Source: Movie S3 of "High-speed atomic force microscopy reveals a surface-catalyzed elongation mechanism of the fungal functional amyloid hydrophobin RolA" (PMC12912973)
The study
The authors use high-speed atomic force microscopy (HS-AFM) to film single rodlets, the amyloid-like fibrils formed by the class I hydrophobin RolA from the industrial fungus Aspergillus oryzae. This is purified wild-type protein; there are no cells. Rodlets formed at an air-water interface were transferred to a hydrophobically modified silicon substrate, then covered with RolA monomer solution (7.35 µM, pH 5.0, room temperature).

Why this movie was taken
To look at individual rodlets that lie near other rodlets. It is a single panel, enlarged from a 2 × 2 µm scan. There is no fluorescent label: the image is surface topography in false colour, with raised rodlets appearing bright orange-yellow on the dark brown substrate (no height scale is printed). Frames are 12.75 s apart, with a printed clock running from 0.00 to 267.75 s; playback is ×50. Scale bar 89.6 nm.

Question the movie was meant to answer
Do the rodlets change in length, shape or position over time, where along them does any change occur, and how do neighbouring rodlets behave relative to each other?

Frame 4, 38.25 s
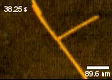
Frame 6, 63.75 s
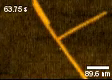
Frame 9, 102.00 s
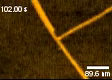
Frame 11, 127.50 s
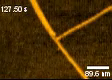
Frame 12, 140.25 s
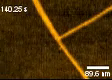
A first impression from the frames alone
A second rodlet elongates in close register along its neighbour's flank. Seen: the thick segment's shoulder advances from roughly 120 nm from the junction to contact. It follows the flank with no visible gap, and the part behind it stays broad to the view edge, which argues against a fixed-length rodlet sliding. Inference: the flank may guide the tip or supply weakly held monomers, giving a route to the laterally packed rodlet layers known for class I hydrophobins. The two may instead simply have started parallel on the surface.

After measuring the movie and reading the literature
A second rodlet grows along its neighbour's side
A second protein rod appears on the side of an existing one, grows along it in both directions in close contact, and stops where a side rod joins; the paper already presents this growth as its example of bundling.

RolA rodlets pack side by side into films. Does this movie show a second rodlet growing along a first? It does, in 1 of 1 event here, but the test of whether the neighbour speeds it up came out against: over frames 1-7 the flank front averaged 0.78 nm/s and the bare branch tip 0.99 nm/s, and in the front's active window the two match. The paper's faster bundled growth is a population result, 13.9 against 7.4 nm/min, which one pair cannot refute.

What is seen: the shoulder waits about 122 nm from the junction for four frames, then reaches it by frames 11-12. Only the edge facing the branch is displaced, and the lower arm stays narrow in the same frames. No height scale exists and two ridges are never resolved, so a second strand is inferred from the one-sided shoulder and a signal about 1.5 times single.

Movie S1, the wide field of the same recording, supplies what the crop hides. A thick spot of about 20 nm passes threshold at S1 frame 14, just behind the host's advancing tip, after a weaker rise over earlier frames. Its inner end runs to the junction while its outer end grows the other way, trailing the host tip. A fixed-length sliding rodlet cannot do this. The first reader's conclusion holds, though one reason was wrong: early on, the segment is not broad to the view edge.

The lower arm then stays single for about 1,500 s. Blocking by the branch is inferred from this one halt; the authors likewise drop data after collisions. A second thick segment travels along the branch from 251 to 55 nm, with a ratio of 1.44-1.68 against 1.08-1.21 in the lower-arm control. That makes 2 of 2 tracked events in this T, both from one sample.

Untested: guidance, since no free tip was seen to turn; monomer supply by the flank; and origin. Flank nucleation fits 1 of 2 onsets, as the branch's second strand began where a bright body touched its end.

The source paper reports the observation outright. Fig. 3 is this event, Fig. S3A draws the same geometry, and the Discussion offers capture of monomers and film building. Growth along a parent fibril is also published for huntingtin and lithostathine. The finding is real and already in print, hence the low score.

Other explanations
1. Sliding fixed-length rodlet. For: the inner front moves. Against: both edges move apart and the segment lengthens more than tenfold. About 1%.
2. One strand that widens, twists or gains a layer. For: two ridges are never resolved, the offset is only about 2.4 px, and the pair narrows later. Against: one-sided shoulder, its own moving ends, signal about 1.5 times single. About 6%.
3. Scan, drift or display artefact. For: coarse pixels, blur in S1 frames 45-62. Against: the lower-arm control does not step (1.08-1.21 against 1.34-1.68), no repeated frames, persistence in S1. About 1%.
4. Two rodlets that began parallel by chance. For: first seen already on the flank. Against: no separate parallel rodlet before S1 frame 14. A small fragment landing there is not excluded.
5. The tip pushes on the branch and bends the host. Kink about -2, then -6 degrees before contact, -8 after, but later between -3 and -8 with scan conditions. Not supported.

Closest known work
Nearest: PMC12912973 (source, opened): the same event in the same movie, with population kinetics. Left over: the onset position, the outer end's growth, the long halt and the second event on the branch, all details of the same recording.
PMC12203585 (opened, passages): HS-AFM of huntingtin exon 1; secondary fibrils start on a parent fibril, elongate along its surface, typically both ways, and build bundles. Differs in protein, visible aggregate build-up and later branching off.
PMC2951901 (opened, passages): HS-AFM of lithostathine; laterally associated protofibrils grow independently, sliding is excluded, growing ends meet another fibril to form false branch points. Differs in protein and zipper-like association.
PMC11506133 (not opened, abstract opening only): secondary nucleation on A-beta 42 fibrils by liquid AFM.

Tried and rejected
- Faster flank growth in this pair: not found; slightly slower over frames 1-7.
- Pushing or bending at the junction: angles drift without lasting change.
- Closer packing after contact: the pair narrows by about 1 px while the single strand does not; uninterpretable without raw height.
- First branch-front threshold failed; replaced by a step fit with positive and negative controls. It is unreliable before frame 43 and after 121, where the step is weak.
- Flank nucleation as a repeated event: 1 of 2 onsets only.
- Frame matching by correlation drifted; the +13 offset rests on early matches, onset geometry and the Fig. 3 clock.

